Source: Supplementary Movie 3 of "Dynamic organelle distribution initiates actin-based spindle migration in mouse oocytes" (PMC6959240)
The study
The authors ask how the actin nucleator formin-2 (FMN2) acts on the position of the first meiotic spindle. They inject oocytes with mRNA encoding pieces of FMN2, release them from prophase arrest and film them by confocal microscopy.

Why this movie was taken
It belongs to a set of three comparing a control wild-type oocyte with wild-type oocytes expressing one of two FMN2 fragments, tested as possible dominant negatives. This one most likely shows the fragment called CLD (amino acids 1-135); the file carries no label, so the other fragment, SLD (amino acids 275-734), cannot be fully excluded. Single panel: grey is the transmitted-light image of the oocyte, magenta most likely marks the chromosomes (the spindle itself is not labelled). The printed clock runs from 00:00 to 03:00, read as hours:minutes, with 37 frames, so about 5 min apart. No scale bar is printed.

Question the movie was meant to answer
In an oocyte expressing this fragment, does the position of the chromosomes change over time, and if so when, how far and in which direction?

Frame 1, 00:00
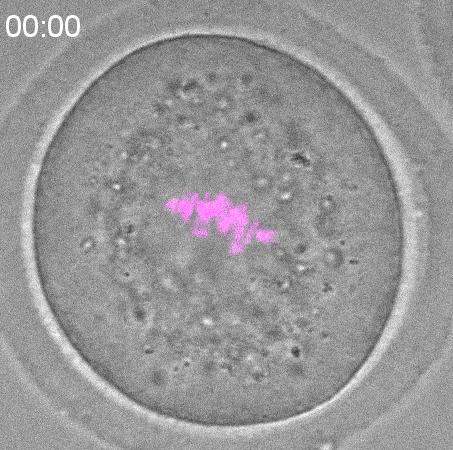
This is a mouse oocyte in meiosis I, a large cell inside its zona pellucida that must divide very unequally, keeping most of its cytoplasm and discarding half of its homologous chromosomes in a small polar body. Its spindle assembles near the middle, without centrioles, so it normally has to travel to the cortex before anaphase. That journey depends on actin. From other work, FMN2 nucleates filaments in the cytoplasm and around the spindle, and oocytes lacking it leave the spindle central and usually fail to extrude a polar body. The expressed fragment, probably CLD, comes from the N-terminal part of FMN2 and lacks the actin-nucleating FH2 domain. It could therefore occupy the sites or partners that endogenous FMN2 needs, and failure of the chromosomes to move would fit that.

The oocyte has already lost its nucleus and gathered its bivalents into a ragged band within a few micrometres of the cell centre, far from the cortex all round. Several bivalents project from the band, so this is probably late prometaphase or early metaphase I. The granule-poor cytoplasm flanking the band probably holds the unlabelled spindle, whose axis should run roughly across it. The cell is round, with no polar body in this plane, so migration has yet to begin.

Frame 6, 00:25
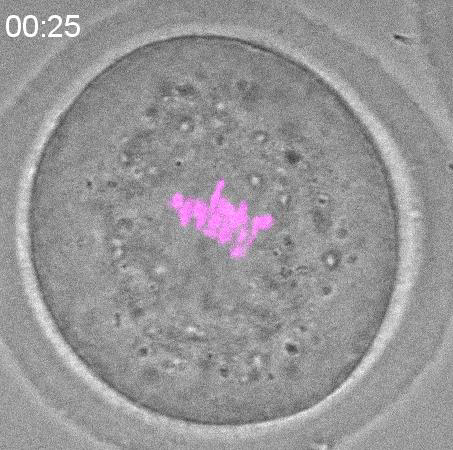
The oocyte is working on its chromosomes but not yet moving them. Individual bivalents now stand out as rods lying roughly across the band, along the presumed spindle axis, as expected if microtubules are pulling their homologous kinetochores toward opposite poles. One bivalent at the band's edge sits apart at 00:05 to 00:10 and is back against its neighbours by 00:25, while another extends poleward on the opposite side from about 00:15. With no clean plate and no separation into two sets, this looks like continued congression and stretching rather than anaphase. In other mouse oocytes, kinetochores in meiosis I make and correct attachments over hours, which fits this restlessness.

The group as a whole remains central: relative to the cell outline, its midpoint shifts by only about a micrometre, no more than the bivalents' rearrangement could produce. So the spindle forces acting on chromosomes seem active without net transport. Twenty-five minutes is too short to blame the fragment, because normal migration could simply start later.

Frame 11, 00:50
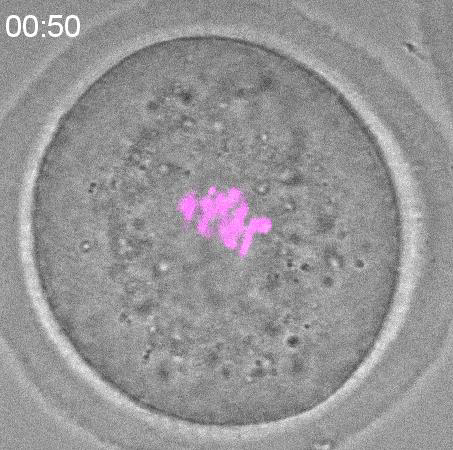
The oocyte keeps its chromosomes under spindle tension but still does not carry them toward the cortex. The bivalent that had extended poleward remains stretched out until 00:35, shortens by 00:40 and no longer stands out from the band by 00:45, which suggests that its pull has been rebalanced between the two poles, although tilting out of the focal plane could look similar. The band becomes slightly shorter end to end, but a rod-like bivalent at one edge still projects at 00:50 and the plate remains uneven. Alignment therefore seems to be continuing, with no sign of homologue separation.

Relative to the cell outline, the group's midpoint stays within about a micrometre of its earlier position. Cytoplasmic granules keep shifting around it, so the cytoplasm is not frozen, though this does not show whether FMN2-dependent actin is intact. Fifty minutes without transport is compatible with a blocked FMN2 function, but also with migration that has yet to start.

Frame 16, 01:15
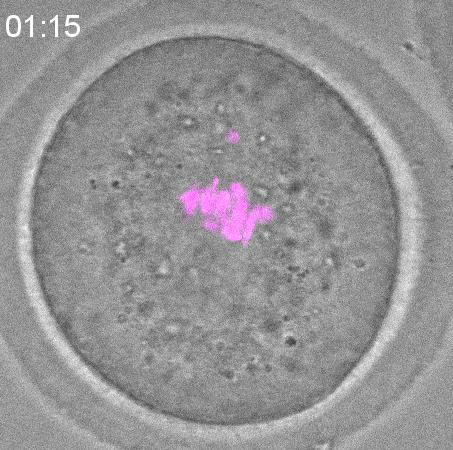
The oocyte still has not completed alignment, and a small chromosome-marker body now lies well away from the band. A rounded end projects from the band on that side at 01:00 and 01:05. By 01:10 a separate faint spot lies about 3 µm from the band's edge, and by 01:15 it is roughly 9 µm out (taking the oocyte as about 75 µm wide). About 1 µm/min, roughly along the presumed spindle axis, would suit a bivalent or univalent pulled toward one pole by an unbalanced attachment. It could also be a chromosome entering the focal plane, or a fluorescent aggregate. Its origin in the band was not seen. The rest of the group stays together, so this is not anaphase.

The rod-like bivalent at the opposite edge stretches outward at 01:00, then draws back by 01:15. That retreat explains much of the main group's 1–2 µm midpoint shift toward the spot's side, so spindle migration is not yet established.

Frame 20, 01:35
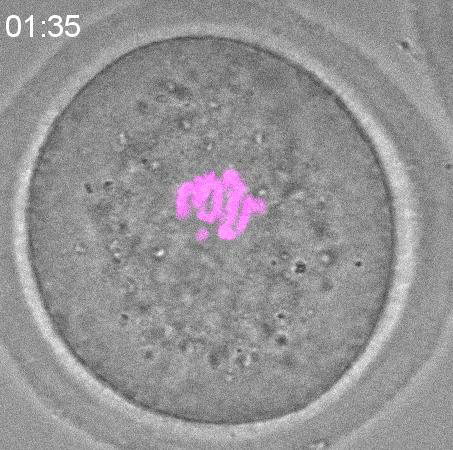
The oocyte seems to be resolving the stray chromosome while tightening its hold on the rest. The small body moves about 2 µm farther out by 01:20, then reverses to within about 4 µm of the band by 01:25, and is no longer visible at 01:30. Probably a polar chromosome was carried back to the plate, although the rejoining is unseen and it could have left the focal plane. Another small body sits just off the band's opposite side at 01:35, so alignment is still imperfect.

Bivalents now lie side by side as elongated rods and open loops along the presumed spindle axis. The loops suggest homologues pulled apart but still held by crossovers, although neighbouring bivalents could enclose similar gaps. Anaphase has not begun.

Both faces of the band move 1–2 µm toward the side where the first stray body lay, which single-bivalent rearrangement explains less well. This may be slow drift of the spindle, but the group remains far from the cortex.

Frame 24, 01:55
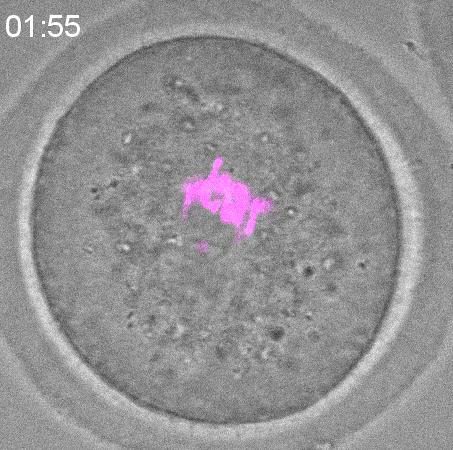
The oocyte is still pulling individual chromosomes to opposite sides without transporting the group. The small body opposite the earlier stray persists throughout, so it is probably a real misaligned chromosome, though an aggregate remains possible. It creeps about 3 µm poleward, far slower than the first stray, and its gap from the band widens from about 1 to 5 µm, partly because a thick bivalent end on that side shortens by 01:55. It also dims, probably by leaving focus.

On the other face a bivalent end bulges out at 01:40, thins by 01:45 and stands out as a narrow rod by 01:55. Thin strands now also trail from the opposite face. This suggests strong, uneven kinetochore pulling, perhaps nearing anaphase, but no two sets have separated.

Relative to the cell outline, the main group shifts less than 1 µm and stays over 25 µm from the nearest cortex. The slow drift suggested at 01:35 has paused. This need not mean that FMN2 function is blocked: an oocyte in the set's first movie, also unlabelled but probably the control, has moved its chromosomes only about 5 µm by the same clock time, against about 4 µm here.

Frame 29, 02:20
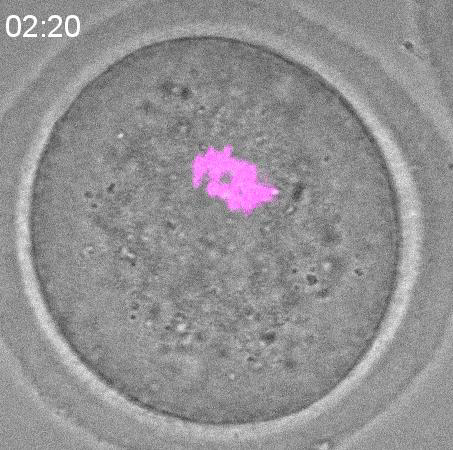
The oocyte is now both gathering its chromosomes and shifting them toward the nearer cortex. The stray chromosome reverses from its pole at about 0.6 µm/min, lies close to the band by 02:05, touches it at 02:15 and is indistinguishable from it by 02:20. This return makes a misaligned chromosome more likely than an aggregate. The loose rod at the band's edge also folds in, leaving a more compact plate. Probably opposing kinetochore attachments are being restored, and homologues have not separated.

Meanwhile the whole group moves about 4 µm, mostly along the presumed spindle axis, in the direction of the 01:35 shift. Both faces advance, while a dark granule beside the band's tip and the cell outline stay in place, so bivalent rearrangement or bulk displacement explains it poorly. The pause before 01:55 was therefore temporary. At about 0.15–0.2 µm/min this resembles slow spindle migration, perhaps driven by remaining FMN2 activity, so a complete block is less likely. The chromosomes remain over 20 µm from the cortex.

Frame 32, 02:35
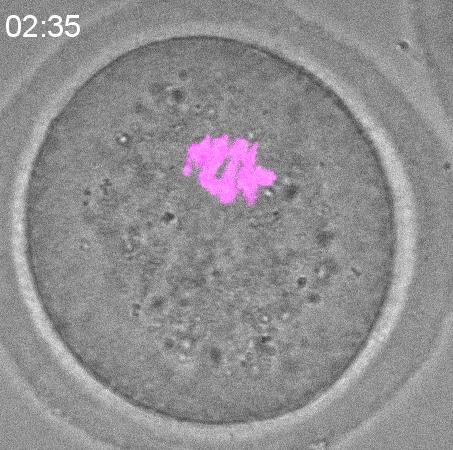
The oocyte keeps carrying its chromosomes toward the nearer cortex, so the movement first clear at 02:20 now looks sustained. The group advances about 2 µm in 15 min relative to the cell outline, in small, similar steps (about 0.15 µm/min). Both faces advance, mostly along the presumed spindle axis, leaving behind a bright granule that lay at the band's tip. A dark granule beside the tip and a bright one farther off do not advance either, but a granule 8–9 µm behind the group follows it by about 2 µm and keeps its distance. The cytoplasm as a whole is therefore not moving, although something behind the spindle travels with it, either pushed from the rear or dragged along. Residual FMN2-dependent actin is a plausible source, but actin is not labelled. This further weakens a complete block, though slowing or delay remains possible. About 20 µm still separates the leading face from the cortex.

Meanwhile the compact plate reopens: the central gap lengthens into a slit, and by 02:35 a cleft separates elongated bivalents side by side. This suggests homologues under stronger bipolar tension, although bivalents tilting into focus could contribute. Two sets have not separated, so anaphase has not visibly begun.

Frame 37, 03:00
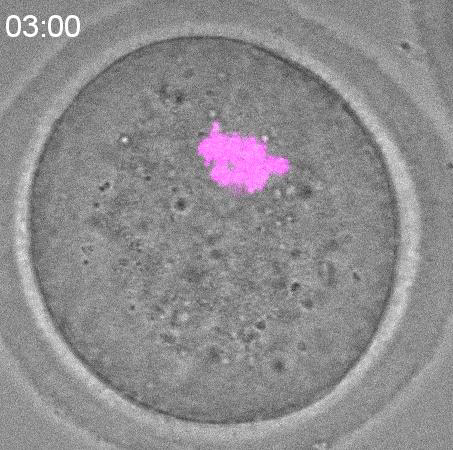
By the end of the movie, the oocyte has displaced its chromosomes clearly off centre but has not delivered them to the cortex. The group advances another 2–3 µm relative to the cell outline. Most of this comes between 02:40 and 02:50, when the trailing face moves up, and only a small, more sideways shift follows. The group now lies about 15 µm from the cell centre, with 17–18 µm still ahead of it.

The granule behind the group keeps following at 7–9 µm, and turns sideways with it after 02:50. A granule beside the tip shares only the sideways shift, and a more distant bright one does not follow. The co-moving zone therefore seems to lie mainly behind the spindle; actin pushing from the rear, local streaming or simple drag are all possible.

The slit seen at 02:35 closes by 02:45, so it was not a steady approach to anaphase. A narrow bivalent end projects from the leading face by 02:55, and homologues remain together. Complete block of transport looks unlikely. Slowing is not evident either: an oocyte in the set's first movie, probably the control, moves its chromosomes about 14 µm over the same clock, against about 13 µm here, and it too stops short of the cortex.

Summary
A mouse oocyte in meiosis I must bring its spindle to the cortex before separating homologues, so that the polar body stays small. Microtubules pull homologous kinetochores toward opposite poles, and in other work FMN2-nucleated actin moves the whole spindle, which fails to migrate in Fmn2 knockouts (PMC4383420). This oocyte's chromosomes begin as a ragged band about 2 µm from the cell centre. For the first 50 min they rearrange with almost no net transport. Single bivalents stretch and retract, and a probable stray chromosome moves poleward at 01:10–01:20, then reverses. A second stray, seen from 01:35, rejoins the band by 02:20. The group drifts slowly before 01:35, barely moves until 01:55, then advances at roughly 0.1–0.2 µm/min until about 02:50, slowing at the end. At 03:00 it is clearly off centre but still short of the cortex. Homologues have not visibly separated and no polar body has formed, so probably metaphase I or late prometaphase I persists.

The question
Yes, the position changes. Relative to the cell outline, the chromosomes move about 13 µm (taking the oocyte as 75 µm wide) toward the nearer cortex, roughly along the presumed spindle axis. They are almost still from 00:00 to 00:50, about 6 µm from the centre at 01:35, 10–11 µm at 02:20 and 15 µm at 03:00, with 17–18 µm remaining ahead. The set's other two movies, also unlabelled, give a comparison on the same clock. In the first, probably the control, the chromosomes also stay within about 2 µm of their start until 01:25, reach about 5 µm at 02:00 and 14 µm at 03:00. In the second, probably the other fragment, they never move more than about 1.5 µm. So this oocyte behaves like the probable control: one oocyte per condition shows no clear block, delay or slowing by this fragment. A modest effect cannot be excluded without more oocytes, confirmed identities and expression levels, depth tracking and later times.

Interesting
1. Probable stray chromosomes move poleward and return (01:10–01:30; 01:35–02:20). This could be correction of unbalanced attachments. I am moderately confident for the second, whose return is followed to the band, and less so for the first, whose rejoining is unseen. Tracking labelled kinetochores and microtubules in three dimensions, with Aurora kinase inhibition, would test it.

2. The plate opens and closes (loops at 01:35, slit at 02:35, closed by 02:45) without anaphase. Bipolar tension may fluctuate while crossovers hold homologues together. Confidence is low to moderate, because tilt could mimic it. Kinetochore-pair distances and a securin reporter would separate tension from anaphase onset.

3. Sustained transport starts only about two hours into the clock, as in the probable control, and from 02:20 a granule behind the group follows it at a nearly constant 7–9 µm while the tip, side and distant granules do not advance with it. In other work, spindle-peripheral FMN2 and its actin help mitochondria gather around the spindle (PMC11095938), so organelles and actin behind the spindle may travel with it; drag or local streaming could look the same. The late start is well supported; the co-movement rests on one granule. Actin, organelle and spindle imaging, flow mapping and acute actin depolymerisation at about 02:00 would test the cause.

